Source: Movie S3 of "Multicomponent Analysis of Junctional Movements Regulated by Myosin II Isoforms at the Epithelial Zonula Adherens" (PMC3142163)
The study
The authors film cell-cell junctions in confluent MCF-7 cells (a human breast epithelial line) and measure how the zonula adherens, the belt-like apical adhesion structure, behaves when either of two non-muscle Myosin II isoforms, IIA or IIB, is depleted by lentiviral shRNA.

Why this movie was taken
It is the Myosin IIA knockdown condition, to be compared with control and Myosin IIB knockdown movies. Endogenous human E-cadherin is knocked down and replaced with mouse E-cadherin-EGFP, shown here in greyscale (brighter means more E-cadherin). Knockdown cells also express soluble mCherry, which is not visible here, so which cells in view are transduced cannot be told from these frames. Single panel: one z-section at the level of the zonula adherens, taken from spinning disc confocal stacks (60x objective, 37°C), one frame every 102 s, for about 49 min (clock in min:s). No scale bar; the analysis used 0.11 µm per pixel, but whether this applies to this file is unsure.

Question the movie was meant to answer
Do E-cadherin-marked contacts change position over time in Myosin IIA-depleted cells, and if so, how and how much?

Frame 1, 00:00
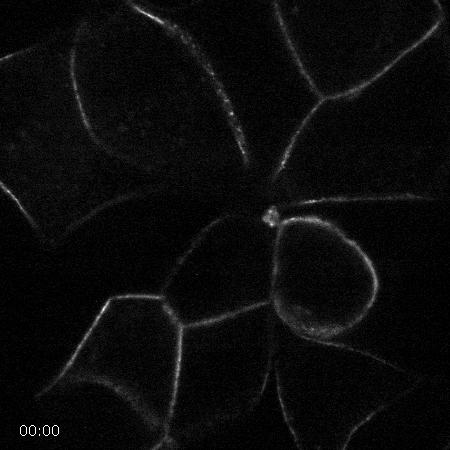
These MCF-7 epithelial cells hold together through E-cadherin, whose extracellular domains bind those of the neighbouring cell while its cytoplasmic tail couples, through catenins, to cortical actin. At the zonula adherens, Myosin II pulls on that actin. From other work, this keeps junctions under tension and helps cadherin gather into a firm apical belt. Contact position reflects a balance of pulls and pressures between neighbours, so depleting Myosin IIA tests whether contacts still hold their place, or drift or buckle.

At the start, the sheet is still joined: E-cadherin-EGFP outlines most cells and marks clear three-way vertices, so IIA loss has not abolished adhesion. The belt is uneven, though. Some contacts are straight and continuous, others bow, one long contact is broken into puncta, and several fade out before the central meeting point. Those gaps may be weak cadherin accumulation or membrane leaving this single optical section. One cell is strikingly round with cadherin around its whole edge, perhaps rounding for division or being squeezed out; without a DNA marker I can't say. The cadherin-rich cluster beside it could be folded membrane or a cell remnant. One frame gives shape, not motion, and cannot attribute these features to IIA loss without the control.

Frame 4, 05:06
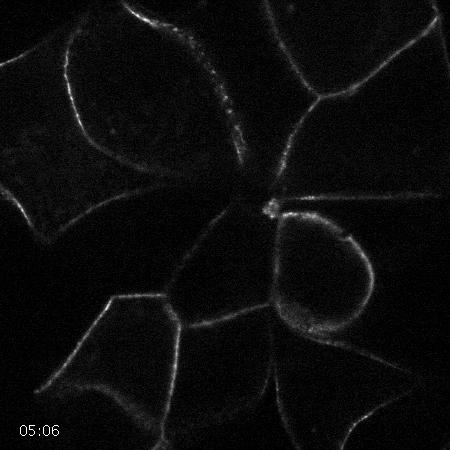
The monolayer remodels gently while its adhesions hold. No contact opens and no cell swaps neighbours, but contacts shift by different amounts and directions. The round cell's upper corner, with the cadherin-rich cluster, advances steadily toward the central meeting point while its lower-left corner stays put, so its straight inner edge lengthens by roughly a tenth. The upper-left cell's border meanwhile bulges outward a little each frame, and the upper-right and lower-left cells' vertices barely move. Such unequal motion suggests local imbalances of tension and pressure between neighbours rather than stage drift alone.

The round cell's smooth outer edge also develops a step-like notch on its upper side, with one stretch of membrane offset inward from the next. This is probably a local buckle or uneven pull at the cortex. The cell neither divides nor shrinks markedly, so its fate remains open.

The punctate contact grows broader and more beaded, consistent with cadherin clusters spreading over a tilting membrane. The bowed contact beside it sharpens and extends inward along with its neighbour; joint recovery favours membrane entering the section over new cadherin. Whether IIA loss causes any of this still needs the control.

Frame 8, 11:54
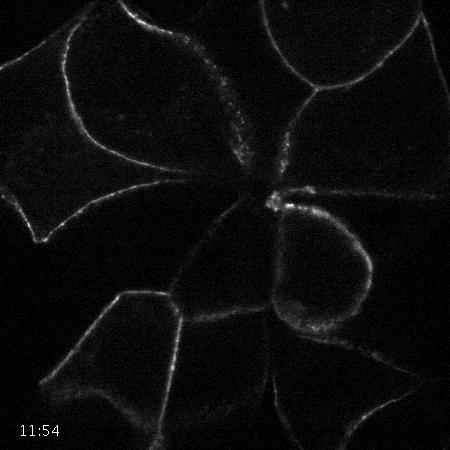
The junctions keep changing shape, as expected if the forces between neighbours are still rebalancing. The upper-right cell changes most in outline. Its lower border goes from a wavy line to a smooth, outward-bulging arc as its outer vertex moves inward, while the left cell's lower vertex hardly moves, so stage drift alone cannot explain it. A rise in that cell's pressure or cortical tension, or slackening in its neighbours, could each do this.

The contact that ends at the round cell's lower-left corner, where four cells seemed to meet, starts to pull back: by 11:54 its end stands slightly off the round cell. That four-way point is probably beginning to split into two three-way vertices, though the joining membrane may just be dim in this section.

The round cell keeps elongating along its inner edge, and its upper notch shrinks until it is nearly gone, so that was a transient buckle. The neighbouring horizontal contact gathers E-cadherin into a small swelling that, in the last two frames, becomes a raised kink, probably folded membrane or a local pull.

The left-hand contacts sharpen while the punctate contact and the retracting one broaden. This mixture fits membranes tilting through the section better than a general gain or loss of E-cadherin. Attribution to IIA loss still needs the control.

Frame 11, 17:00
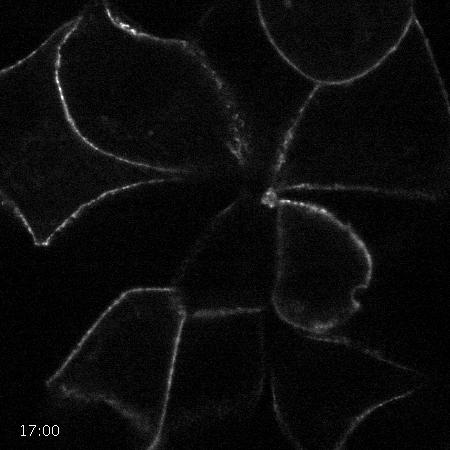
The round cell's cortex buckles again, this time more sharply and at a different site: the lower outer edge, not the upper one. That edge is smooth at first, then dents slightly and deepens over the last two frames into a hooked indentation with E-cadherin still lining it. A focal inward pull, a push from the neighbour, or slack membrane folding could each do this. So more than one stretch of this cortex can deform. The cell still shows no division.

The split at the round cell's lower-left corner grows. The end of the lower contact, together with the faint vertical contact below it, retreats to about a tenth of the round cell's width away, leaving only faint signal across the gap. This fits a new, short, cadherin-poor contact lengthening between the cells above and below, though membrane outside the section remains possible.

Elsewhere, the horizontal contact loses its kink, so that was a temporary fold or pull, and the contact below the upper-right cell straightens as that cell's border becomes more tightly curved. The upper-left cell's border bulges further into its left neighbour, while the lower-left cell's outer side shifts inward and its upper corner rounds. These opposed movements argue against simple stage drift and fit local force rebalancing. A role for IIA loss remains unproven without the control.

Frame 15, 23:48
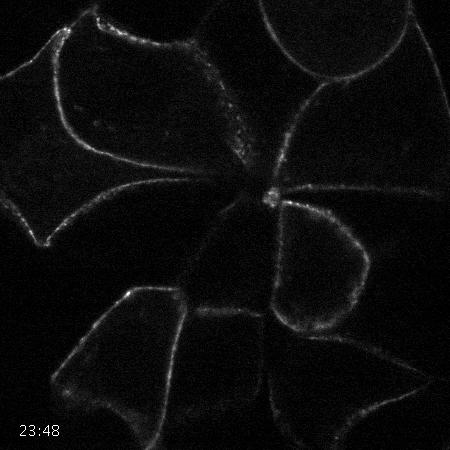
The round cell's cortex recovers its shape: the hooked indentation persists at 18:42, shrinks to a shallow notch by 20:24–22:06 and is essentially gone at 23:48. The cell is now clearly taller than wide, its outer side is more angular, and it has not divided. Two buckles that reversed within minutes suggest a cortex that deforms and re-tensions, probably through actin and residual myosin, although membrane unfolding or relief of a neighbour's push would look similar.

At the upper left, the left cell's narrow tip withdraws. The two contacts flanking it now converge farther down, leaving a short single contact beyond their junction. This could be true vertex movement or a tilted edge entering the section. The upper-left cell's border rounds into a tighter bend as it continues to press into that neighbour.

The upper-right cell's lower vertex slides sideways, so the attached contact bows. The lower-left cell's upper corner brightens along its bend, and a separate cadherin-rich spot appears near its outer lower corner, perhaps local clustering or folding. The lower contact, which used to slope up to the round cell, now lies level and still ends short of it, so the split at that corner persists with only faint signal bridging it. Specificity to IIA loss still needs the control.

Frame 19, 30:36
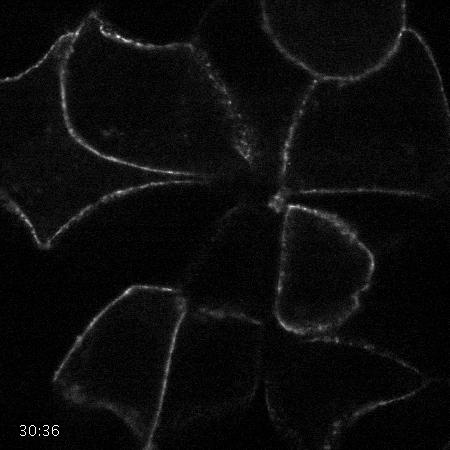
The round cell's cortex buckles a third time. Its lower outer edge is smooth at first, shows a faint irregularity by 27:12, then dents into a step at 28:54 that is sharp by 30:36, while its upper outer edge becomes rougher. This is the same place as the second buckle, which suggests a locally slack or unevenly pulled stretch of cortex, though a push from the neighbour remains possible. E-cadherin still lines the fold, and the cell has not divided.

The upper-left cell's border reverses direction and withdraws steadily from its left neighbour, so contacts wander back and forth as the force balance shifts.

The upper-right cell's vertices also move unequally. Its right vertex slides down the cell, arching the once-straight contact attached there, while its lower vertex slides back the way it came and that contact straightens. The lower-left cell's upper corner stays bright and becomes a firmer bend, but the spot near its outer lower corner fades into a diffuse patch, so that accumulation or fold was temporary.

The lower contact now slopes down toward the round cell, the opposite of its starting tilt, and the gap between them widens further as the round cell's inner edge begins to move off. Attribution to IIA loss still needs the control.

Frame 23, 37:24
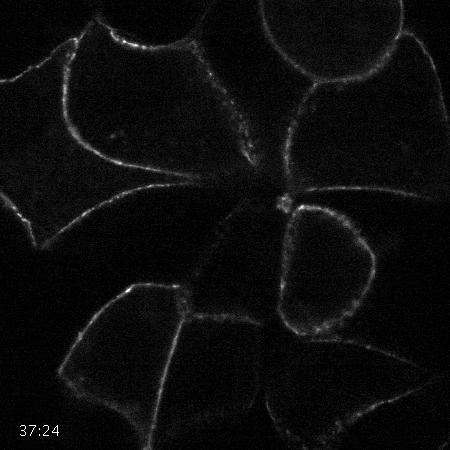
The round cell's cortex smooths out for a third time. Its stepped fold shrinks by 32:18, is only a slight irregularity at 34:00 and is gone by 35:42. E-cadherin still lines the edge, now in a beaded band along the lower side. Repeated recovery within minutes shows that this cortex can still restore its shape, probably through residual contractility or internal pressure, though relief of a neighbour's push would look the same. The cell's corner beside the cadherin-rich cluster also rounds by 37:24, while its inner contact broadens, perhaps as the membrane tilts.

The round cell's inner edge moves further from the end of the lower contact, which itself stays in place. The separation reaches about a fifth of the cell's width, crossed only by faint signal, so the two vertices that once coincided are now clearly apart.

Elsewhere, the contact below the upper-right cell bows again, reversing its recent straightening. The left cell's lower vertex moves slightly outward while the lower-left cell's outer vertex moves inward. Different vertices therefore shift unequally, which stage drift alone cannot explain; whether such wandering exceeds control cannot be told from this condition alone.

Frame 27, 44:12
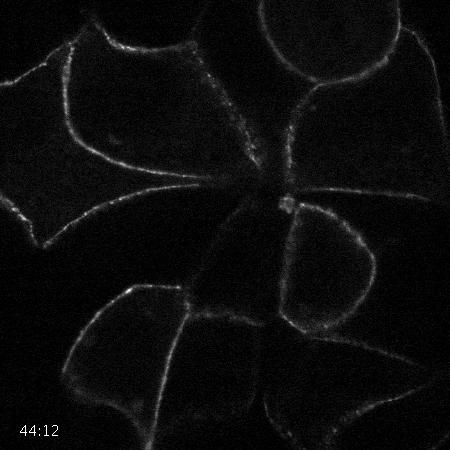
The round cell's cortex goes a full interval without a new buckle and becomes more taut-looking and angular instead. Its rounded corner beside the cadherin-rich cluster sharpens to a point, its lower inner edge straightens, and E-cadherin along its lower side narrows from a beaded band to a thinner line. Renewed cortical tension or pull from attached contacts could do this; the thinning may simply be membrane turning upright in the section. Buckling is therefore intermittent, and the cell still has not divided.

The horizontal contact above it flattens from an arch to nearly straight by 40:48, consistent with a change in tension or in the pressure difference across it. The upper-right cell's lower border, previously rounded, flattens and shows a slight corner only at 44:12, while its right vertex moves back up, reversing its earlier slide. The lower-left cell's outer vertex continues inward and its inner contact bows. The punctate contact hardly changes. Adhesions persist through this uneven, partly reversible remodelling, whose dependence on IIA loss still needs the control.

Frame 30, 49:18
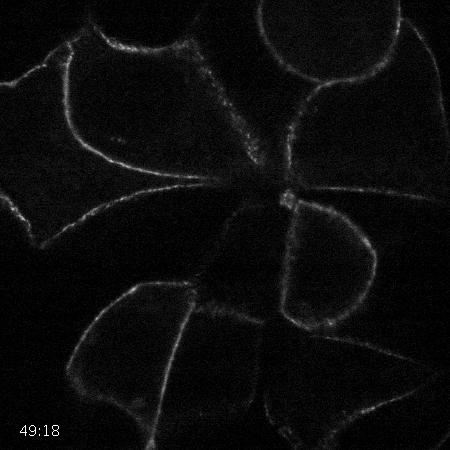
The cells keep adjusting their borders to the end. The round cell forms no new buckle. Its lower outline softens slightly, so the sharp, taut-looking corners at 44:12 did not last, and it has not divided within the movie. Its lower-left corner stays separated, by about a quarter of its width, from the lower contact that met it at the start; faint signal still bridges the gap, so a short, cadherin-poor contact between the cells above and below is more likely than a hole. This is a lasting vertex rearrangement, though not a proven neighbour exchange.

The clearest change is in the faint contact on the round cell's left. It becomes irregular by 47:36, then bends sharply at 49:18, with a faint arm, glimpsed in some earlier frames, reaching toward the cadherin-rich cluster. Local pulling could bend it, or membrane may have tilted into the section.

The lower-left cell's upper-right vertex shifts up and inward, while its upper edge extends to meet it. The upper-right cell's right vertex continues upward and its lower-border corner smooths away. The upper-left cell's border develops a small kink near its top.

Over 49 minutes, contacts moved unequally and often reversibly, consistent with shifting force balance. Whether IIA loss increases this movement needs the control.

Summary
MCF-7 cells stay joined because E-cadherin binds across each contact and, through catenins, links to cortical actin that myosin pulls on. Contact position reflects the balance of tension and pressure between neighbours. Over 49 minutes that balance shifted and the sheet held together, but one vertex rearranged: the contact that met the round cell's lower-left corner (00:00) pulled back from about 11:54, reversed its tilt, and ended about a quarter of that cell's width away, with only faint signal across the gap. A four-cell meeting point probably split into two vertices joined by a short, cadherin-poor contact; a full neighbour exchange is not shown.

The upper-right cell went from polygonal (00:00) to nearly circular in outline (23:48), while its vertices slid back and forth. The upper-left cell pressed into its neighbour until about 23:48, then partly withdrew. The lower-left cell moved more steadily: its outer vertex travelled inward and its outer side bowed. The initially round cell grew about a tenth longer and narrower by 23:48 and became D-shaped, losing under a tenth of its sectioned area by the end. Its cortex buckled around 05:06 (upper outer edge), 17:00–18:42 and 30:36 (both lower outer edge), recovering within minutes each time. It never divided, so rounding for division now looks unlikely. E-cadherin appearance also changed, with left-hand contacts sharpening by 11:54, partly perhaps because membranes tilted through the single optical section.

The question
Yes, contacts change position, but unequally. The lower-left cell's outer vertex and the upper-right cell's right vertex each end displaced by very roughly a fifth to a quarter of a cell width, about 3.5 µm if the published scale applies. The left cell's lower vertex moves only about a third as far, so stage drift cannot explain the larger shifts. Some movement is directional (lower-left cell), some partly reversible (upper-left border), and some is bending.

In the paper's control movie contacts end displaced by similar amounts, but wander about their own trend only about half as much as here; the IIB-knockdown movie also wanders roughly half as much. Extra back-and-forth motion without IIA is therefore suggested, not established: this is one field per condition, with uncertain scale and a single section that confuses sliding with tilting. In other work, IIA depletion shortened the actin bundles along MDCK junctions, while IIB loss affected the actin nearest the membrane [PMC6756789], so weaker damping is plausible but untested here.

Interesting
1. The round cell's cortex buckled three times, roughly 12–14 minutes apart, then stopped; only the second and third shared a site. This could be pulsed contractility, perhaps using residual IIA or IIB, or shoving by a neighbour. The buckling is clear, but three events at two sites cannot establish rhythm. Test: image myosin IIB and F-actin together, faster and in 3D, then inhibit ROCK.

2. Several contacts converge on a dim centre beside a lasting E-cadherin-rich cluster, like a rosette. It could mark a past extrusion, a remnant of a dead cell or folded membrane; I am confident of the arrangement, not its origin. Test: full z-stacks, a membrane dye, a caspase reporter and earlier filming.

3. One upper contact stays punctate to 49:18 while its neighbour across the same cell sharpens. The cells sharing it may differ in knockdown, or the membrane may slope. I am moderately sure the difference is real, unsure of its cause. Test: map mCherry, reconstruct the contact in 3D, and compare recoil after laser cutting and E-cadherin FRAP.

